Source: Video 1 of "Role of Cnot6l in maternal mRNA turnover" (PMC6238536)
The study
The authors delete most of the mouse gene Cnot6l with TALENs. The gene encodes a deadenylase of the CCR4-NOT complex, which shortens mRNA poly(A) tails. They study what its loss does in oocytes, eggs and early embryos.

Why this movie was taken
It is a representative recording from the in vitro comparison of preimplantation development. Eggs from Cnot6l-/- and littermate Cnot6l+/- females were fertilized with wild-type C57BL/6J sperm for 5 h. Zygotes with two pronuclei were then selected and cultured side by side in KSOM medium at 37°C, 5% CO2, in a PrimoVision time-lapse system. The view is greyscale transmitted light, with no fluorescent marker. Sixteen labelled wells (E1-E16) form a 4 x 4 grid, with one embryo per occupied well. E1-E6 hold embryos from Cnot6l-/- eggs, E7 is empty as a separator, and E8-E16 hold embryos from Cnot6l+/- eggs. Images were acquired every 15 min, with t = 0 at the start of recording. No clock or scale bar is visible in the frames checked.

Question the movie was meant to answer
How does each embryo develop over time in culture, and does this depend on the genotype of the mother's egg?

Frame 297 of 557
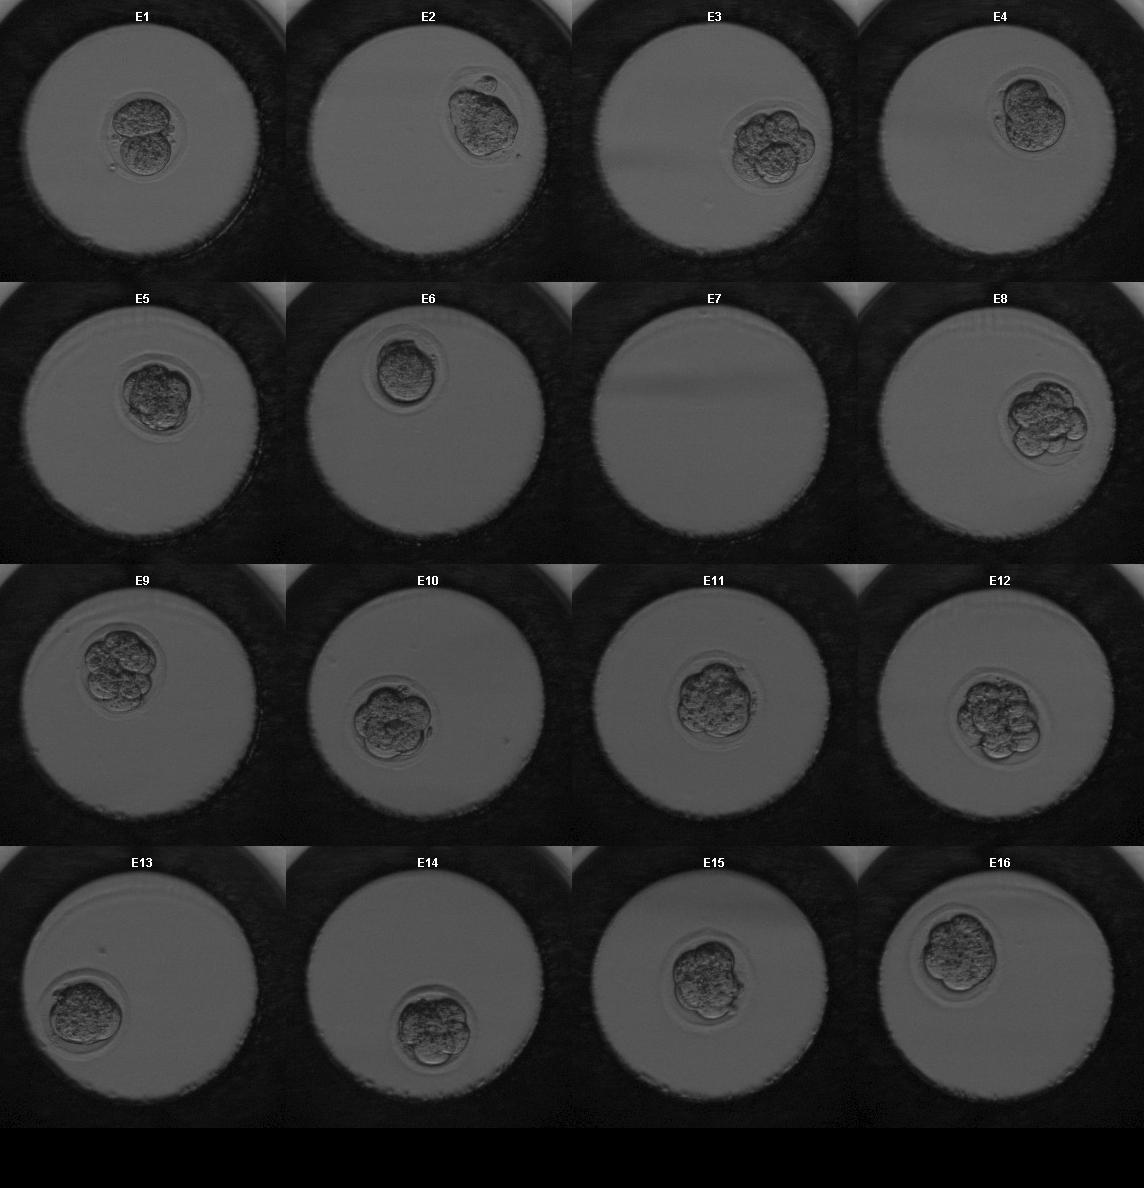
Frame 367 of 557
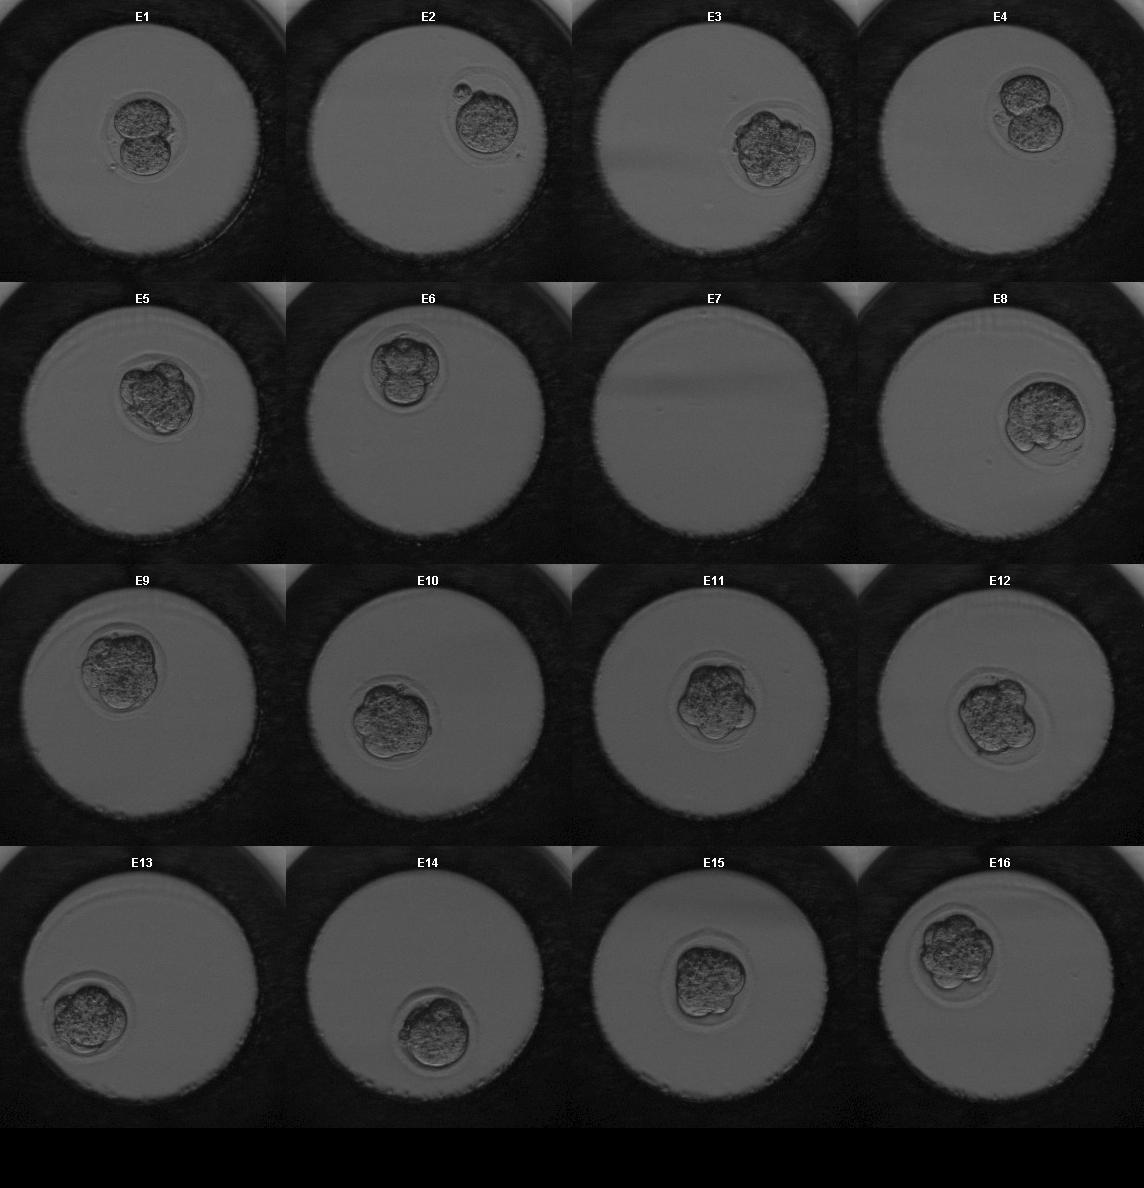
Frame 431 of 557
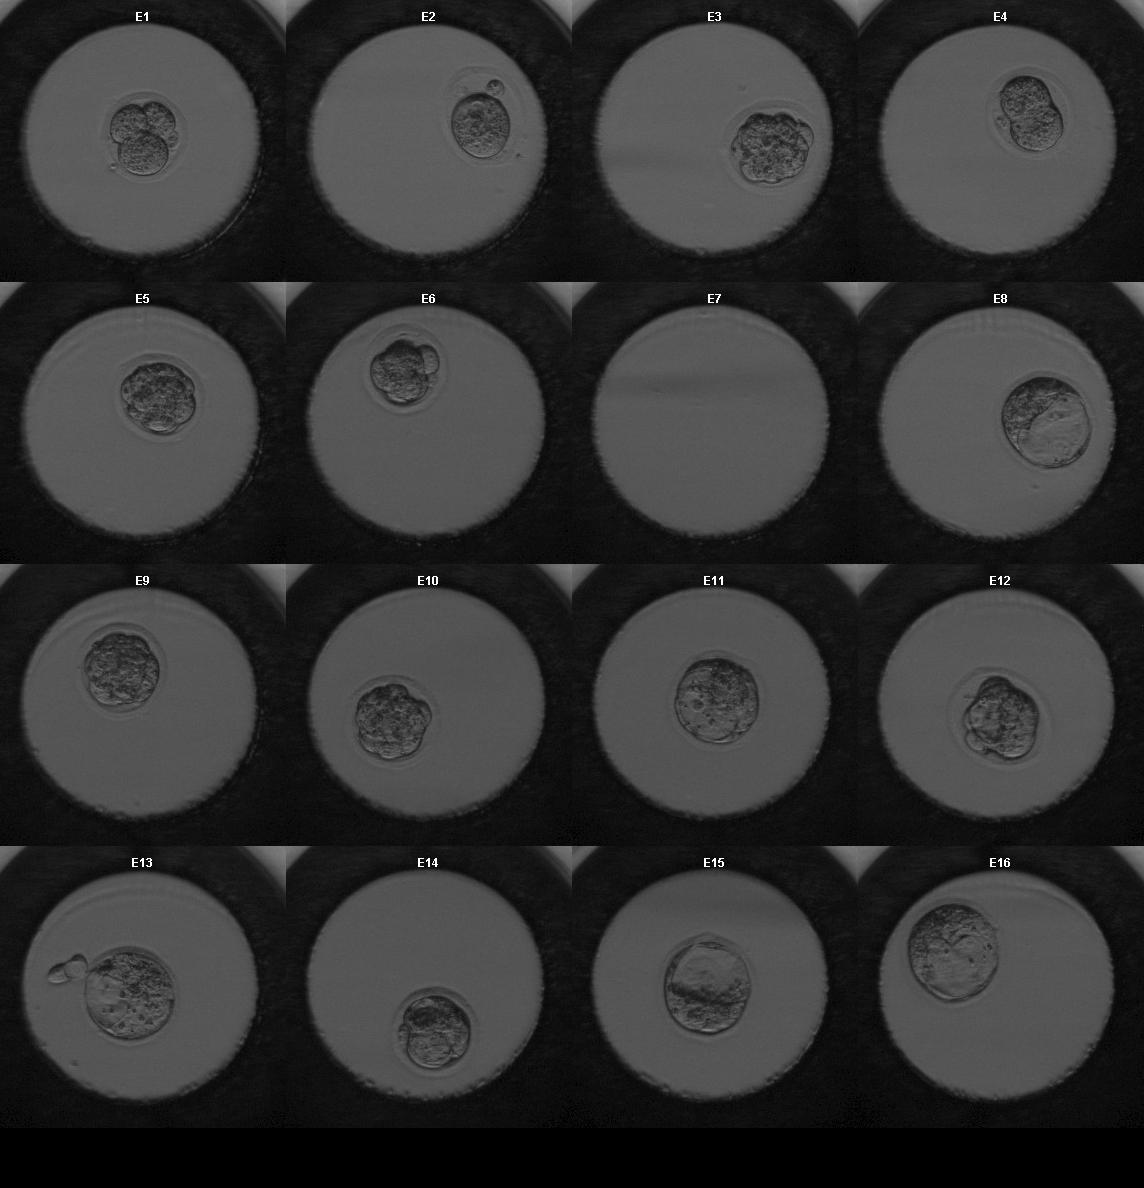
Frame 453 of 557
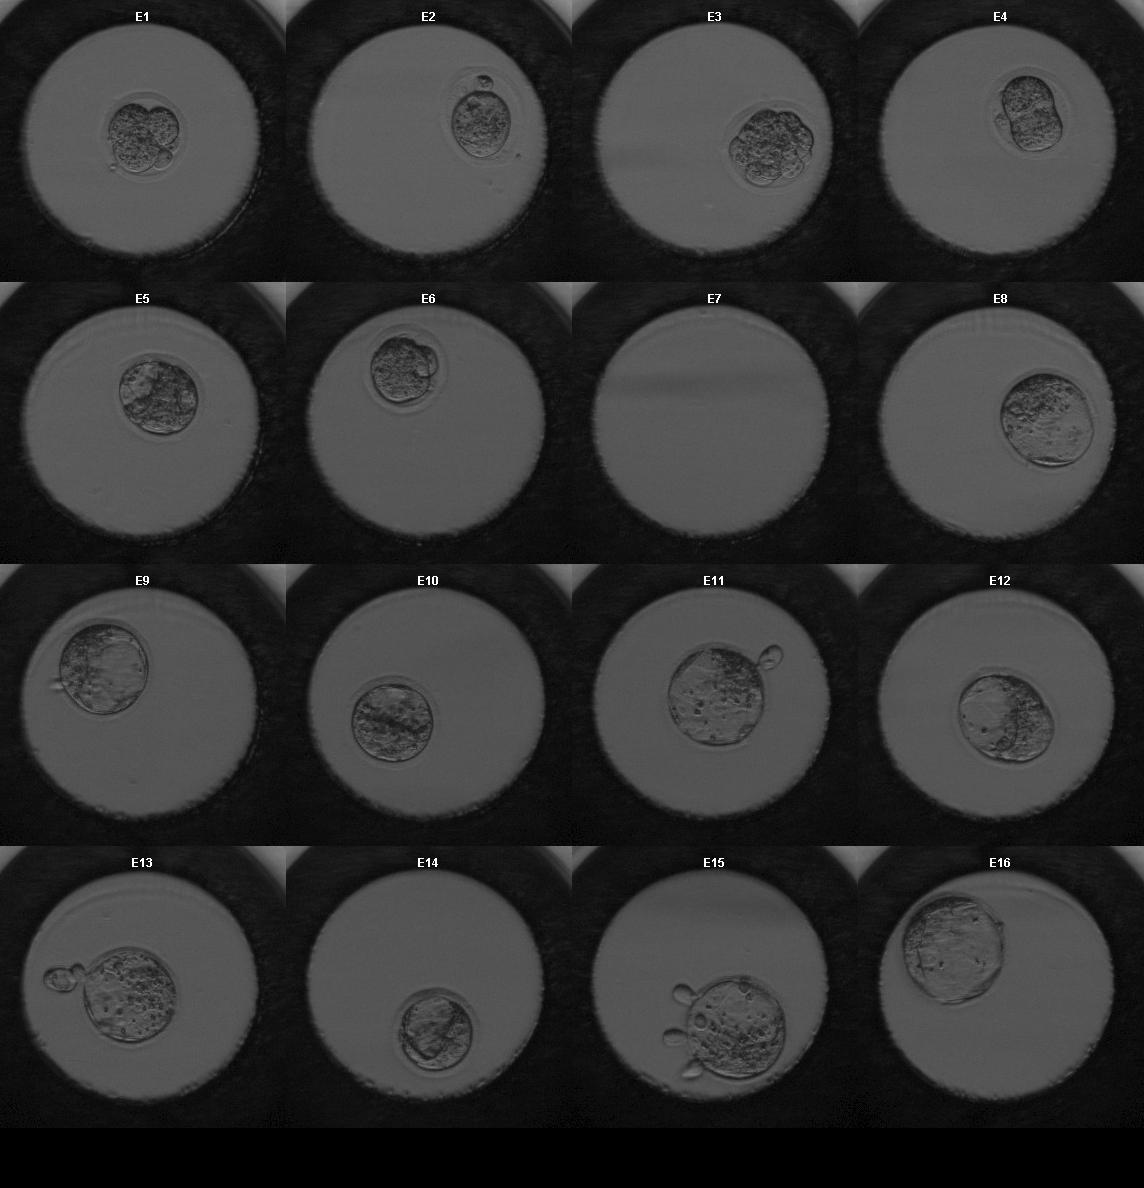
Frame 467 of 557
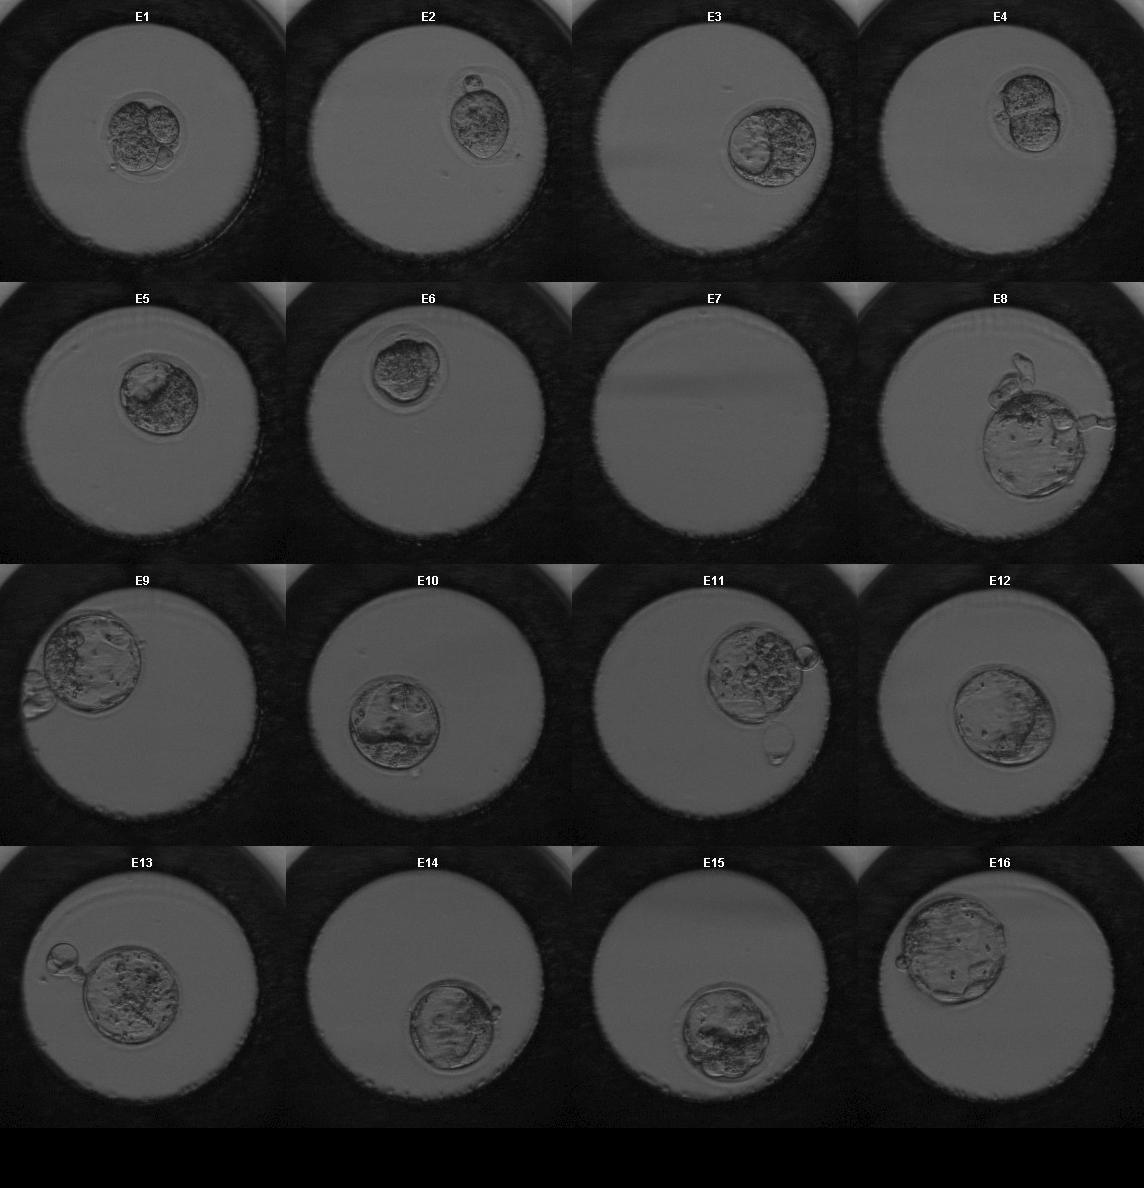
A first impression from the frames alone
Two-cell embryo repeatedly flattens its blastomeres together and rounds them again without dividing. Seen: E4's two cells press into one smooth ovoid outline around frames 271-302, while cleaving siblings begin to compact. They are two round cells again by about 334-414, flatten once more around 429-445, and round up again, with further partial rounds to the end and no clear cleavage. Established: compaction uses E-cadherin adhesion and cortical actomyosin, and mitotic cells loosen contacts. Inference: the adhesion programme may start on an embryo-age timer that does not count divisions. The rounding phases could be mitotic entries that exit without cytokinesis, so E4 may be cycling and becoming polyploid rather than resting. Focus and rolling could mimic part of this.

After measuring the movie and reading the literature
Stalled two-cell embryo probably tilts, not compacts
A mouse embryo stalled at two cells seems to merge into one oval and then separate again, most likely because the pair slowly tips so that one cell lies over the other in a flat camera view.

No z-stack, membrane marker or nuclear marker exists for this movie, so contact angle, rotation and DNA content cannot be measured directly. The silhouette test that should separate tilt from true contact growth is inconclusive for the first episode. What follows concerns one embryo and two episodes.

E4, from a Cnot6l-/- egg, divides at about frame 71-75 and shows no clear later division. Its outline does shorten twice, against all 9 baseline windows each time.

The first episode (about 264-316) was described as a smooth ovoid. At full resolution it is two overlapping outlines: at 273-285 the lower rim of the upper cell crosses the lower cell, and at 297-309 the upper rim of the lower cell crosses the upper one. The same appearance accompanies an open roll at 524-527. Measured against the 4 earlier baselines, the loss of area and length without widening fits a tilt of about 30 degrees; against the 5 later ones, the area loss is smaller and the widening larger, nearer contact growth. The crossing rims are therefore the main evidence, and I put tilt at 0.85.

Two other Video 1 embryos spend long periods at two cells. E6 shows overlapping rims from frame 80, one cell nearly hiding the other at 240-300, and two separate cells after 324: an independent example of the illusion, starting well before compaction age. E1 neither shortens nor hides its interface at 264-302, although its area falls by about 5%. Neither supports an age timer, but two embryos cannot exclude one. Video 2 showed no lasting two-cell arrest in sampled frames; its heterozygous E16 shows similar overlap, so the effect is not confined to mutant-derived embryos.

The second episode is less certain. At 406-414 the waist fills while the interface stays edge-on, which allows some real contact growth. At 404-424 the interiors of both cells drift the same way, and width does not rise in 8 of 9 baselines, which favours rolling. I put tilt at 0.6.

A failed-mitosis reading fits poorly with a rounded phase of about 17.5 h; polyploidy is untested.

The source paper plots median cleavage times (Fig 2C) and counts arrests, without describing this behaviour in the parts read. That the preimplantation programme can proceed without cleavages is published (PMC8096435), and moving two-cell blastomeres are known in human embryos (PMC6521525). Nothing new is established here.

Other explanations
1. Compaction on an embryo-age timer (episode 1 about 0.1; a partial real contact increase in episode 2 about 0.25). For: timing near sibling compaction, later-baseline silhouettes in episode 1, waist filling at 406-414. Against: crossing rims; E1, another two-cell embryo at that age, keeps its length (84.5 to 84.1-84.7 px) and edge-on interface. E6 is not a counter-example or a repeat: its merging starts by frame 80, long before compaction age, and shows overlap. Among the two comparison embryos none supports a timer, but n is 2.

2. Mitotic entry and exit without cytokinesis (about 0.03). For: none visible; no chromosome marker. Against: a 17.5 h round phase, versus about an hour for mitotic rounding (established knowledge). Polyploidy is untested.

3. Focus change as main cause (about 0.03; as a contributor more likely). For: a fixed focal plane blurs an oblique interface. Against: steady zona edges on the kymograph; focus alone would not produce crossing rims.

4. Degeneration: a dark body appears in one cell at about 530-557; likely for that period only.

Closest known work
PMC8096435 (opened, passages only): mouse Myh9/Myh10 mutants and fused embryos carry on morphogenesis and lineage programme on time regardless of successful cleavages. Same: the general idea behind the proposed timer. Different: engineered, with markers and contact angles; no reversible two-cell flattening in the passages read.

PMC6521525 (opened, passages only): human two-cell blastomeres bounce, wobble or roll with fragmentation. Same: movement and shape change of two-cell blastomeres in time-lapse. Different: human, mean 3.84 h after first cleavage, not days of arrest.

What is left as new: nothing established; one ambiguous episode in one embryo.

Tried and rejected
Neck-to-width ratio in 13 wells: debris fills the notch, so it does not measure contact angle. Silhouette model: baseline-dependent in episode 1, so demoted from main evidence. Solidity: changes sign with segmentation. V2 E16 as a "smooth oval" control: withdrawn in that form, because its inner rim stays visible and its solidity falls from 0.963 to 0.946; it is kept only as an example of overlap. Optical flow: cannot separate tilt from convergence in episode 1. Periodicity: too few events. Nuclei: not reliably visible, so DNA content was not judged. The first E6 and E14 crops were cut off; E6 was redone, E14 was not used.

